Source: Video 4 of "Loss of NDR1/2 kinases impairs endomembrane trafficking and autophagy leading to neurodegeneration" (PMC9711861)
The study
The authors remove the related kinases NDR1 and NDR2 from mouse neurons in vivo, or knock them down with shRNA in cultured rat neurons, and examine membrane trafficking, autophagy and neuronal health.

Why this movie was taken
It is the knockdown condition of a live-imaging comparison; Video 3 is the scramble shRNA control. Cultured rat hippocampal neurons were transfected with GFP-ATG9A at 5 days in vitro (DIV5), infected about 4 h later with lentiviruses expressing NDR1 and NDR2 shRNAs, and imaged at DIV11 at 37°C on a spinning disk confocal (100x oil objective). Green is GFP-ATG9A, a tagged transmembrane autophagy protein. Single panel; per the methods, axons were imaged within 200 µm of the soma. Frames are 500 ms apart, for 2 min (241 frames). No clock, scale bar or label is seen in the first and last frames; the methods give 0.11 µm per pixel for analysis, but whether this file keeps that scale is unsure. Which end faces the soma is not marked.

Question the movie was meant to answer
How does GFP-ATG9A behave over time in the axon of a neuron depleted of NDR1 and NDR2?

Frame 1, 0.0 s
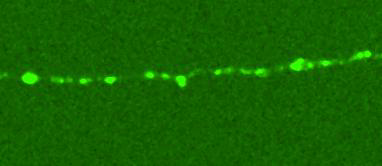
This axon holds GFP-ATG9A in discrete membrane pools strung along a thin process, as expected for a protein that spans the membrane and must travel on vesicles. ATG9A is a lipid scramblase. In other work on neurons, ATG9A vesicles bud from the trans-Golgi network, ride kinesins along microtubules to presynaptic sites, and cycle there through exocytosis and endocytosis. They help seed autophagosomes, which form largely in the distal axon and return toward the soma on dynein. NDR1 and NDR2 are kinases linked to membrane trafficking, so depleting them tests whether ATG9A carriers still move and are distributed normally.

At this first moment, ATG9A is unevenly distributed: a few large, bright accumulations, one bulging off the axon's line, are separated by smaller, dimmer puncta and nearly empty stretches. The small puncta are probably single carriers or tight groups of them. The large ones could be vesicle clusters at boutons, endosomal or autophagic compartments, or cargo held in axonal swellings; ATG9A alone cannot tell these apart, and overexpression may enlarge them. A still image cannot show which pools are mobile, and without the scramble control the clustering cannot be attributed to NDR1/2 loss. The soma's direction is also unmarked, so any movement cannot yet be called anterograde or retrograde.

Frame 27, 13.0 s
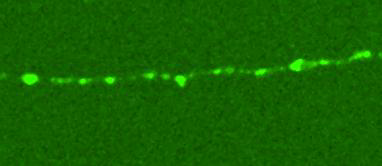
The axon holds its ATG9A in two behaviours: large pools that stay put and small carriers that move between them in steps. Over 13 s the big accumulations keep their positions and nearly their shape, including the one bulging off the axon, the round one at one end of the stretch and the large one beside the elongated end pool at the other. They are probably anchored or confined, since even slow continuous transport, at a few tenths of a micrometre per second, would have shifted them visibly.

One small carrier can be followed. Next to the mid-axon pool that neighbours the large accumulation, an elongated patch resolves into faint puncta; the brightest sits still, hops roughly 1 µm toward the pool at about 6 s (if the file keeps the published scale), pauses for about 4 s, then runs into the pool by 11.5 s and leaves its site dim. A pause, a quick hop and another pause suit a vesicle that engages a motor only briefly, though one short step could also be diffusion. The satellite on the end-pool side of the large accumulation spreads into a weak bridge toward its neighbour. Some ATG9A membrane is therefore still mobile after knockdown, but whether less than normal needs the scramble control.

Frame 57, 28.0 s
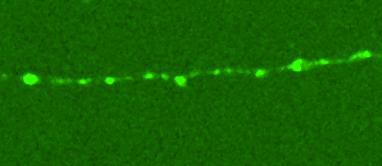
The axon now shows its clearest directed step: a small ATG9A carrier leaves the mid-axon pool and travels to the large accumulation. The pool, stretched at 13 s, puts out a punctum on the accumulation side at about 14 s; it covers nearly 2 µm in roughly 2 s (at the published scale), peaking near 1 µm/s, and stops at 15.5 s. That speed suits a microtubule motor better than diffusion. The pool is rounder once the punctum has left. A carrier entered its other side just before 13 s, so the same vesicle may have passed through, though it cannot be followed inside the pool.

The carrier then pauses about 4 s beside a dim punctum that was already in the gap, creeps another half micrometre, and is lost from the gap by 27 s as the accumulation gains a tapered extension on that side. It has probably docked with or joined the pool; fusion cannot be resolved. On the other side of the accumulation, a dim carrier makes a run of about 1.5 µm toward the end pool at 16.5–18.5 s. Motor-driven transport therefore survives in this knockdown axon, but here in short runs that end at the next pool, while the large pools stay in place.

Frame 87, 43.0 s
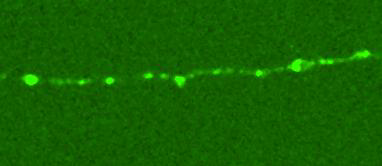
The axon keeps exchanging ATG9A membrane locally around pools that stay put. Beside the large accumulation, on the stretch nearest the end pool, a compact punctum at 28 s becomes joined to the accumulation by a bright strand at 29 s and resolves into two by 30.5 s. The site brightens by roughly 15% as this happens, so a second carrier has probably been drawn in along the strand; refocusing could contribute, but a single carrier simply dividing would not add signal. The two separate most clearly around 35.5 s, then lie close together again at 43 s without either leaving, so both are confined to one site.

ATG9A also links this pair to the accumulation as a faint strand through most of the interval. By 43 s that strand has thinned, leaving a short skirt on the accumulation and a dim gap before the pair. Its vesicles have probably drawn back to one side or dispersed, although a loss of focus could contribute. Elsewhere, the anchored pools hold their positions, and no resolvable carrier makes a long run, which fits local shuttling better than long-range transport.

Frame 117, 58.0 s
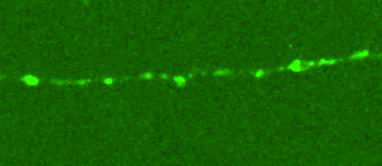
The axon moves a carrier from the end pool to the pair of carriers beside the largest accumulation. The end pool briefly shows several bands at 45.5 s, so it is probably a cluster of smaller compartments, and by 48 s it puts out a strand toward the pair. At 50.5 s a distinct punctum lies just outside the pair, giving a row of three, and within another second it has joined the row, which closes into a bar at 53 s. The site brightens by about a fifth at that step and stays brighter, so ATG9A was added rather than merely rearranged. The punctum covers its last half micrometre or so in under a second, fast enough for a brief motor pull. The strand makes the end pool its likely source, although the carrier cannot be followed continuously back into it, and a dim punctum already in the gap may have supplied it instead.

The bar partly separates again by 58 s without leaving the site, and a punctum occupies the gap beside the largest accumulation by 55.5–58 s, so the thinning at 43 s was temporary. Nearer the bulging accumulation, a dim compact pool starts to lose its bright core from about 54 s. The large pools remain anchored: carriers pass between neighbouring sites and stop there, with no long run.

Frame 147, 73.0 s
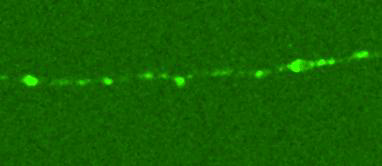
The axon is in a quieter spell: its ATG9A membrane still shifts locally, but with less rearrangement than in the previous 15 s. Beside the largest accumulation, the bar of carriers resolves into two distinct puncta by 63 s. These stay close together through 73 s, and the punctum in the gap remains between them and the accumulation. Such stable spacing suggests that these vesicles are tethered or confined at preferred sites, with only intermittent jostling.

The clearest redistribution is in the dim pool between the bulging accumulation and its neighbour toward the end pool. Already broadening at 58 s, it has lost its bright core by about 60 s and stays drawn out as a weaker strand. Its vesicles have probably dispersed along the axon, though bleaching and a focus change could contribute. A faint carrier also creeps about half a micrometre toward this pool from the bulging side at 61–64 s, far too slowly for a continuous motor run, and is then lost near it. The anchored pools hold position and no carrier makes a clear long run, so confinement still dominates; its dependence on NDR1/2 cannot be judged from this axon alone.

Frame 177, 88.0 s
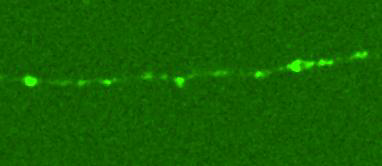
The axon's ATG9A carriers again exchange position next to the largest accumulation, this time toward it. The punctum in the gap brightens by 78 s and stays distinct through 83 s. It then stretches toward the accumulation at 85.5 s, and by 88 s its membrane lies against the accumulation as a broad shoulder, with a clearer gap before the neighbouring pair. This vesicle group was probably drawn in by a brief motor pull or by diffusion into a tethering site. Contact is not evidence of fusion, and the same site formed a similar skirt at 43 s before refilling, so the docking may be reversible.

The pair barely moves, blurring into a bar at 80.5 s and resolving again by 83 s. The end pool ends as two adjoining bands, supporting its earlier reading as a cluster of smaller compartments. The large pools remain anchored, and no carrier leaves on a sustained run at this sampling.

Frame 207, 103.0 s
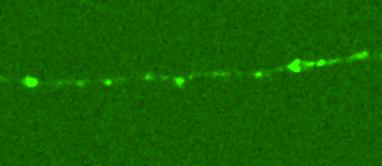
The axon's confined pair of ATG9A carriers becomes unequal, the first lasting change at this site since it settled into two puncta. The members look similar at 90.5 s, but the outer one, nearer the end pool, is smaller by 93 s. After the two blur into a tapered bar, it is only a dim spot at 100.5 s and a weak tail at 103 s, while the inner member stays compact and bright. Some vesicles have probably joined the inner group or spread along the axon toward the end pool. Defocus of the outer carrier alone is also possible, but bleaching should have dimmed its neighbour too.

The membrane drawn against the largest accumulation at 88 s remains beside it as a shoulder, so that association has lasted about 15 s without visibly merging. The end pool tapers toward the pair, perhaps spilling a few vesicles into the stretch between them. The large pools stay anchored, and no carrier makes a clear long run at this sampling.

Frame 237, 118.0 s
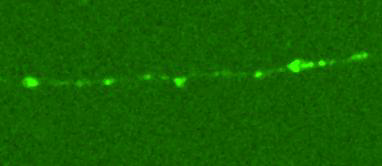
The axon passes small amounts of ATG9A membrane through the gap between the confined pair and the end pool, so these sites probably share vesicles. The outer carrier's weak tail lengthens toward the end pool, giving way to a faint strand by 108 s and a row of dim puncta at 110.5 s. By 113 s a faint spot lies nearer the end pool, and the gap has mostly cleared by 115.5 s. The gap brightens as the outer site dims, which favours dispersal of the outer carrier over defocus alone, but the spots are too dim to follow as one vesicle, and the end pool could equally have supplied some.

The membrane beside the largest accumulation now forms a more continuous extension of it, leaving a sharper gap before the inner carrier; closer packing is likelier than proven fusion. At the bulging accumulation, the small satellite on the end-pool side creeps inward from about 113 s and by 118 s sits against the accumulation as a corner of it. This carrier has therefore docked with or joined the pool rather than simply fading, over a distance of about half a micrometre. With the movie nearly over, the large pools have stayed anchored throughout, with exchange confined to short distances.

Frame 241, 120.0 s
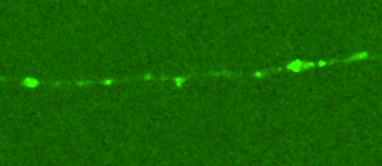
The axon ends the movie as it has behaved throughout, with anchored ATG9A pools and only local shifts among the dim membrane between them. The satellite that reached the bulging accumulation stays as a corner of it through 120 s, so the contact has held for these last seconds, whether docked or fused. On its other side, a dim punctum weakens into haze within half a second; it had dimmed and recovered similarly a few seconds earlier, so this is probably flicker from jostling or focus rather than loss. The inner carrier stays separate from the extension of the largest accumulation.

Over the two minutes, this knockdown axon retains ATG9A mobility, but as hops between neighbouring pools: its farthest likely journey covered only about 5 µm in stages, at the published scale. The scramble axon in the companion movie looks different. It also has stationary puncta, yet at least five carriers cross about 8–20 µm in the same time, mostly one way, with pauses. The contrast fits reduced long-range ATG9A transport after NDR1/2 loss, but one axon per condition cannot establish it, and axons vary in traffic, expression and health.

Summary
ATG9A is a membrane-spanning lipid scramblase, so it moves through axons on vesicles; in other work, these vesicles travel on kinesins and cycle at presynaptic sites. This knockdown axon kept its ATG9A in several large pools that held their places from 0 to 120 s, while small carriers hopped between neighbouring pools and stopped.

The clearest carrier approached a mid-axon pool in steps and entered it by 11.5 s. A punctum left the far side at 14 s, moved nearly 2 µm in about 2 s, paused, and reached the accumulation nearest the end pool by 27 s; the two are probably the same vesicle. On the other side of that accumulation, a site of confined carriers gained a member at about 30 s and another at 51 s, probably from the end pool. A neighbouring carrier drew against the accumulation at 85.5–88 s, the site's outer carrier dispersed from 93 to about 110 s, and a satellite joined the bulging accumulation at 113–118 s. Distances assume the published scale.

The quick hops were probably motor-driven and the long pauses tethering or confinement. The axon's total signal fell by about 37%, close to the scramble movie's third, so bleaching explains most general dimming.

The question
In this axon, GFP-ATG9A behaved as persistent pools with short, stop-and-go exchange. No resolvable carrier made a long run at the full frame rate; the farthest likely journey was about 5 µm in stages. In the scramble movie, at least five carriers crossed about 8–20 µm in the same time, mostly one way but at least one in the opposite direction, among other puncta that stayed put.

The movie pair therefore points to less long-range ATG9A transport after NDR1/2 loss. It cannot prove it with one axon per condition, and very dim or fast carriers, or runs hidden in the bright pools, could have been missed. Transport direction, knockdown level and the identity of the pools remain unknown here.

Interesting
1. Carriers could still move at about 1 µm/s but stopped at the next pool (14–27 s). Motors may work after knockdown while pools capture or stall the cargo. I am confident of the hop and pause, less of the cause. Comparing run speed, run length and pause time across many axons, and imaging another cargo such as mitochondria, would separate a motor defect from trapping.

2. Several carriers ended at the accumulation nearest the end pool (by 27 s and at 88 s), which with its extension brightened by about 6% while the axon as a whole dimmed. The round pool at the opposite end, just as saturated on display, fell by about 20%. That accumulation may be gaining ATG9A. Confidence is moderate, because focus could shift along the axon and saturation distorts bright pools. Photoactivating carriers, with raw intensities, would test capture; correlative electron microscopy would show whether membranes fuse.

3. The site beside that accumulation gained about a fifth more signal when a carrier arrived at 51 s, then lost its outer member after 93 s. Such a site may be a bouton or tethering point with slow turnover. Confidence is good for the gain, low for the identity. A bouton marker and FRAP of the site would test it.

